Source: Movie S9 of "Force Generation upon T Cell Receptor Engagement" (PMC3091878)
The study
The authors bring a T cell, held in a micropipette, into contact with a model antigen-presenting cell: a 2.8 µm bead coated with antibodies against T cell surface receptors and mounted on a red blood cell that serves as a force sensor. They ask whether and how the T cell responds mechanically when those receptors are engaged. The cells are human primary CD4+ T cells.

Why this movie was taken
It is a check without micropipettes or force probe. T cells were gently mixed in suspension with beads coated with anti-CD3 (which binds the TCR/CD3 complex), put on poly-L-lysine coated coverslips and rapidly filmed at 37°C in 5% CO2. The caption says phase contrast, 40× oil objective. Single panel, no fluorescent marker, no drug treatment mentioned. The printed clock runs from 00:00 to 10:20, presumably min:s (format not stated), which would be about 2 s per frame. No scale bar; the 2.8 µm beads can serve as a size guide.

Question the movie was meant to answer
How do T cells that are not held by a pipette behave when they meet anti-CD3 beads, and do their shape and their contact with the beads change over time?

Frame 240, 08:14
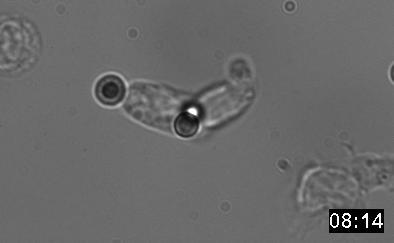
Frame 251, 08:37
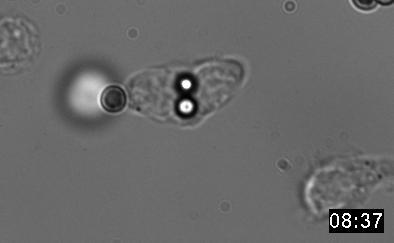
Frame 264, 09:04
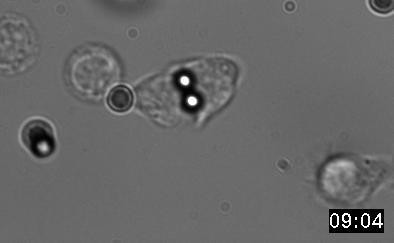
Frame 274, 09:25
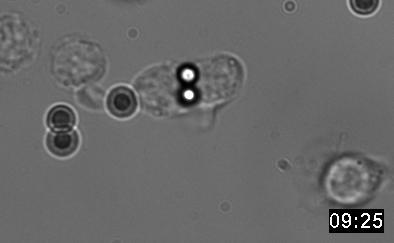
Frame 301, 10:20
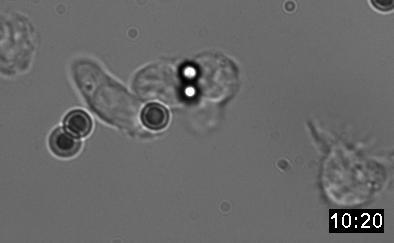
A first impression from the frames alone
A round cell polarises to a bead in steps: crease, clear lobe, narrow stalk, then the whole body flows in. Seen: the cell stays round from apparent contact (about 08:56) until about 09:10. It creases at 09:14, shows a nub by 09:18 and a granule-free lobe reaching the bead by 09:25. The link is a narrow stalk at 09:43, and the body is a bent, then straight cylinder by 10:02-10:20. This is the only full onset in the movie. Established: TCR engagement in T cells triggers actin remodelling after a short delay. Inference: the narrow-stalk stage before body flow suggests two separable steps, actin-driven protrusion and then rear contraction driving cytoplasm and nucleus forward. The lobe emerges beside the bead rather than as a symmetric cup around it.

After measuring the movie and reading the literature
T cell extends a lobe, then body follows
In both T cells whose first response to a coated bead is visible in this movie, a small lobe grows while the body is still roundish and the body becomes a cylinder only later; the source paper already reports the lobe step, and what drives the second step is untested.

First, what is missing: this movie has no control bead, no actin, myosin or nuclear marker and no inhibitor, so no mechanism can be tested in it.

The order of shapes is real in both onsets visible in the movie (2 of 2). The third cell is in focus beside its bead by frame 260 and stays round, with a constant centre-to-bead distance of 44.2 +/- 0.9 px, for about ten frames. A crease, a nub and a granule-free lobe follow at 269-275. The separation grows by about 1.6 um by frame 278, at 0.08-0.10 um/s, and stays there for about 20 s while the body is roundish. Granular cytoplasm then fills the link, a neck moves rearward, and the cell is a cylinder by 297-301.

Several measurements weaken the first reading. The bead accounts for only about 11 of the 15.5 px growth in separation and is held by another cell, so pushing is not shown. The distance trace is not monotonic and the masks often merge with other beads. The body shrinks somewhat during the plateau. The 'narrow stalk' is a strand within a wider faint sheet. The lobe starts between cell and bead. The second cell shows the same order at frames 170-248, with a link stretched by a swinging bead.

In pipette-held cells on anti-CD3, a protrusion comes first in 4 of 4 movies, but a cylindrical body follows in only 2 of 4, S5 and S6. S1 and S2 instead curl round the bead. The full order is therefore seen in 4 of 6 cells and is not universal. With anti-CD18 (S7) no protrusion forms, 0 of 1.

The source paper reports the latency, a 0.12 um/s pushing phase, its block by latrunculin, and cites this movie for tube-like protrusions. Its Fig S5, the figure with free cells, shows a fixed cell with an actin stalk and bulky body. So the first step is already published. The later body entry is not described in the passages I read. Polarisation and nuclear elongation on antigen beads are known in mouse T cells, and neutrophils push and then pull zymosan.

Seen: the two stages are separated in time in these cells. Untested: that they are separate mechanisms and that rear contraction drives the second. The pulling phase or passive drawing-in would look the same. Myosin inhibition in unheld cells with nuclear and myosin labels would decide it.

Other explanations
1. Lobe existed before contact and was exposed by rotation: 5%. Against: in-focus outline smooth for about ten frames, then crease and nub at the bead side; same onset in cell 2 and in pipette-held cells. No z-stack.
2. Link stretched passively as the bead, held by the first cell, is moved: 20% as main cause of link length in the third cell; certain to contribute in the second, where the bead swings widely. For: the bead moves about 11 px between 270 and 278. Against: the nub is already bulging at 273-274, before the bead has moved appreciably.
3. Pressure-driven bleb: 15%. For: clear and smooth at 273-274. Against: ruffled sheet by 284-288; actin in S6 and Fig S5; latrunculin result, all from other cells.
4. Spreading or crawling on poly-L-lysine: 15% for the late stage. For: sticky coverslip, lamella at 287-300. Against: bodies elongate in pipette-held S5 and S6.
5. The second step is the paper's pulling phase: about 50%, compatible with the best explanation. The paper says it does not know whether pulling has its own trigger. No force is measured in S9.

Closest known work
PMC3091878 (source, opened): same cells and beads, same latency, lobe and similar speed. Left over: the order lobe, plateau, then body entry in an unheld cell, visible in the authors' movies but not described in the passages read.
PMC3532443 (opened in part): mouse naive CD4 T cells on antigen-coated beads show actin-dependent polarisation and nuclear elongation, blocked by inhibiting actin polymerisation but not by microtubule depolymerisation. Nearest outside paper to the second step; the passages read give no lobe-then-body time course. They list blebbistatin among the drugs, but I did not read its result, so it may already bear on contraction.
PMC3029235 (opened in part): neutrophils push zymosan out by a pseudopod, then pull it in as cortical tension rises; antibody-coated beads are pulled in directly. Same push-then-pull logic in another cell type.
Negulescu et al. three-stage T-B contact: known only through the source's discussion. PMC13187322 and PMC7049817: abstracts only, less close.

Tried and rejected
Link-width profile: merged with the body and second cell in many frames; strand width quoted by eye only. Mask area and aspect ratio: contaminated by bead doublet and second cell, not used. First bead tracker drifted off centre; replaced by a ring tracker. Centre-bead distance after 287: jumps between 41 and 60 px as the body is no longer round, not used. Comparison with the paper's 45 s latency: from first overlap or first focus to the nub is about 20-45 s, so only rough agreement. 'Only full onset in the movie': rejected by cell 2. 'The lobe carries the bead 1.6 um', in my first draft: withdrawn, as that is the growth in separation and not bead travel. S6 versus S7: S7 front 76 to 84 px against S6 80 to 187 px; S6 is not monotonic (159 px at frame 45), depends on a colour-map threshold, and the probe may be moved; S7 silhouette area also grows from 3166 to 3855 px.

